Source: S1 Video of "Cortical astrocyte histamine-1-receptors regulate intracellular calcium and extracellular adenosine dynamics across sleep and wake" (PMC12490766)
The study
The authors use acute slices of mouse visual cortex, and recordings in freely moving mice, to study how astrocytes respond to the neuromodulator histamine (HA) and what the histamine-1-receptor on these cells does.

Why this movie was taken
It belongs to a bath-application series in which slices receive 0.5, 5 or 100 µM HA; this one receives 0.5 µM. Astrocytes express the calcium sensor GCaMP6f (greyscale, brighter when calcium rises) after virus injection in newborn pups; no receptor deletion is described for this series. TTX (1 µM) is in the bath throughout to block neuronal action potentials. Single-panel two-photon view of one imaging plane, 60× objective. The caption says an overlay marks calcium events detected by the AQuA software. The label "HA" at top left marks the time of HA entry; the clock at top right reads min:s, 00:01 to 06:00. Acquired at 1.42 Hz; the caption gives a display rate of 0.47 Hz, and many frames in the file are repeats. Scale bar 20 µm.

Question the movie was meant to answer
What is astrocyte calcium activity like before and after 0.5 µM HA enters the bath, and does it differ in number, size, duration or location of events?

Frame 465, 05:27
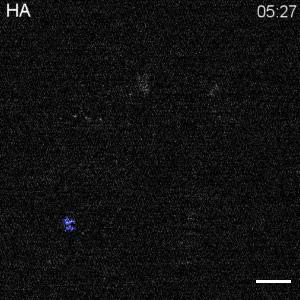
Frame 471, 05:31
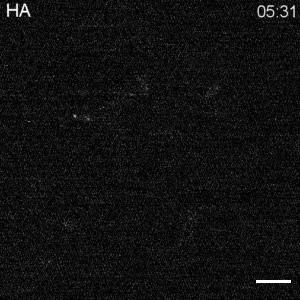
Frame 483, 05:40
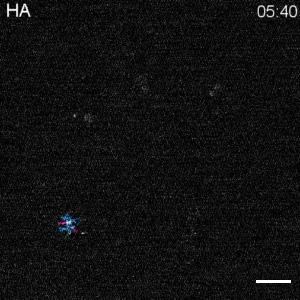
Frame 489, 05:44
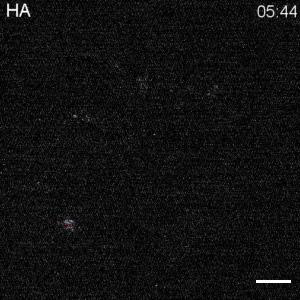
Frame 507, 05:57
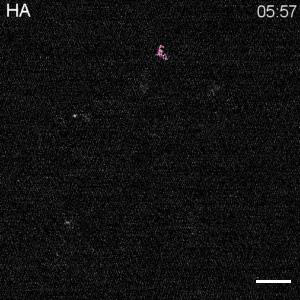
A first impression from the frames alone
One process domain releases calcium three times in about 20 s; the second release is larger than the first and the third is small. Seen: the first event spans about 8 µm. The site does not return to its earlier level, and at 05:36 a second event starts in the same place and grows to about 13 µm. A small re-rise peaks at 05:45. Established: moderate cytosolic calcium can sensitise IP3 receptors, and depleted stores or receptor inactivation would normally make a second release smaller. Inference: the residual calcium, or continuing IP3 production, primes the site, so the short-interval sequence facilitates and then fatigues. This is the only clear repetitive behaviour in the movie and could be an early sign of oscillation under weak H1 drive.

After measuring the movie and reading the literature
One astrocyte spot fires calcium repeatedly
One small spot, probably on an astrocyte process and quiet for over five minutes, gave three overlapping calcium rises late in weak histamine, and this one spot also fired repeatedly in the paper's 100 µM movie, which shows the same field, although no general rule of growing or shrinking releases was found.

Two limits come first. No vehicle or receptor-block movie shows this site, and my attempt to measure receptor-deleted cells in the other movies failed, so neither cause nor mechanism is tested.

The burst itself is real. A spot at lower left is silent for 5 min 24 s, then rises three times in about 23 s. In the least-coloured channel the peaks are 28, 36 and 31 against a pre-histamine SD of 1.4 [18,24]. Between the first two, in frames with no overlay, the signal falls to 8.7 but not to baseline, so the software has not cut one event in two. The second rise covers 69 rather than 44 µm² [15]. The third is not small in absolute level, though it is partly fused with the second. A raised level persists to the end of the file [18]. Drift, repeated frames and overlay leakage do not explain this [1,12,15]. One other of 21 active sites also shows three peaks within 40 s, more weakly, so the burst is not unique [35].

Does residual calcium prime a bigger release? The second peak is about 1.3 times the first in level but only 1.1 times when measured from its trough [38]. Second peaks exceed first in 4 of 10, 12 of 37, 62 of 158 and 12 of 32 pairs in the four movies [38]. With the first peak held fixed, second-peak level does rise with residual in S2, S3 and S4. Height above the trough does not: partial r 0.30 (CI -0.10 to 0.57), -0.20 (-0.34 to -0.04) and -0.04. A raised floor explains most of this, although S2 cannot exclude a weak effect. Facilitation then fatigue is not supported.

The 100 µM movie shows the same field (correlation 0.77; chance maximum 0.12 [16]), which I did not find stated in the paper. This one spot fires there at frames about 177, 186, 207, 222 and 432, starting a few seconds after histamine entry [24,35]. That does not establish a general rule: burst size is uncorrelated between the movies across 21 sites (rho 0.19, p=0.42), and 71% of gaps elsewhere are also 4-15 s [35].

Repeats are common after agonist: 56 of 92 wild-type sites after 50 µM histamine against 3 before, and 14 of 24 after norepinephrine against 0 [38]. Figs 1, 2, 4, 5, S1 and S3 plot event timing, size and rate but no same-site intervals or ratios [6,7,28,36,37,39]. The nearest known result is the Multi-Peak response of astrocyte processes to ATP in slices [29]; repeating hot spots are also cited in a modelling paper [32]. What is left as new is one histamine example, at one site, at two doses. Whether histamine caused the 0.5 µM burst, about 205 s after entry, remains open.

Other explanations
(a) Residual calcium facilitates the next release, then fatigue (about 10%). FOR: rise 2 exceeds rise 1; at this site successive S2 peaks also grow (23.5, 27.7, 31.9, 48.9; the last is inflated by near-white overlay [24]); holding first peak fixed, second peak rises with residual (partial rank r 0.65, cluster CI 0.21 to 0.87, S2; 0.31, 0.17 to 0.45, S3 WT; 0.47, 0.13 to 0.69, S4 WT; 0.72, -0.25 to 1.0, S1) [38]. AGAINST: this is what adding a peak to a raised floor gives. Measured above trough it disappears or reverses: S2 0.30 (-0.10 to 0.57), S3 WT -0.20 (-0.34 to -0.04), S4 -0.04 (-0.40 to 0.34), S1 -0.06 (-0.81 to 0.94) [38]. Second exceeds first in only 4/10, 12/37, 62/158 and 12/32 pairs [38]. An earlier unmasked S3 count was 80/178 [33]. Above-trough height was compared with first peaks not corrected for their own floor, which biases that count (3/10, 5/37, 48/158, 9/32) against facilitation. S2 0.30 does not exclude a weak effect.
(b) Continuing IP3 drive beneath the burst (about 35%). FOR: raised, creeping late level. AGAINST: IP3 not measured.
(c) One event cut by software: about 5% for rises 1-2; about 30% for rises 2-3 (shallow dip).
(d) Focus, drift or overlay artefact (<3%): rises visible in the uncoloured component; no drift.
(e) Spontaneous burst unrelated to HA (about 20%). FOR: late, one burst; Fig 2B antagonist panel still shows recurrent events at fixed heights [36]; unmasked S3 scan had 17-19 pairs before HA [33]. AGAINST: this site was silent before HA in both movies.

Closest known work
NEAREST: PMC5660282 (Taheri et al. 2017; opened, passages read [29]): cortical astrocytes in mouse slices given ATP puffs show Single-Peak, Multi-Peak, Plateau and Long-Lasting responses, more Multi-Peak in processes. Multi-Peak = gaps ≤16 s and at least one trough below 50% of the adjacent peak; this burst fits (13 s; trough about 24-31%). Different: ATP puff, not histamine bath; no same site at two doses.
PMC6726244 (Denizot et al. 2019; opened, passages read [32]): modelling paper whose introduction cites hot spots in fine astrocyte processes where signals are "more likely to occur and repeat". Different: model, no histamine.
PMC4632942 (2015; result abstract only [30]): variable spot-like, mainly spontaneous activity in V1 astrocyte subdomains in vivo.
PMC4580325 (2015; result abstract only [20]): histamine-evoked oscillations in HeLa cells.
PMC12490766 (source; opened).
LEFT AS NEW: only a histamine example, and one site seen bursting at both 0.5 and 100 µM.

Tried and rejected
Repeated frames, temporal averaging, drift [1,12,24]; AQuA splitting [4]; overlay inflation [11,15,24]; a pre-release ramp in frames 471-476 (p=0.39 [24]); second S1 burst at (43,258): one decaying peak plus a minor one at 396 [24]. Withdrawn after checks: that gap similarity marks a site property; that this is the only burst in S1 (see (150,42)) [35]; that the residual correlation is mere ratio artefact (it survives as partial correlation of peak level, but not of height above trough) [35,38]. Genotype split attempted twice: cKO outlines gave 0 ROIs, so no cKO result [35,38].

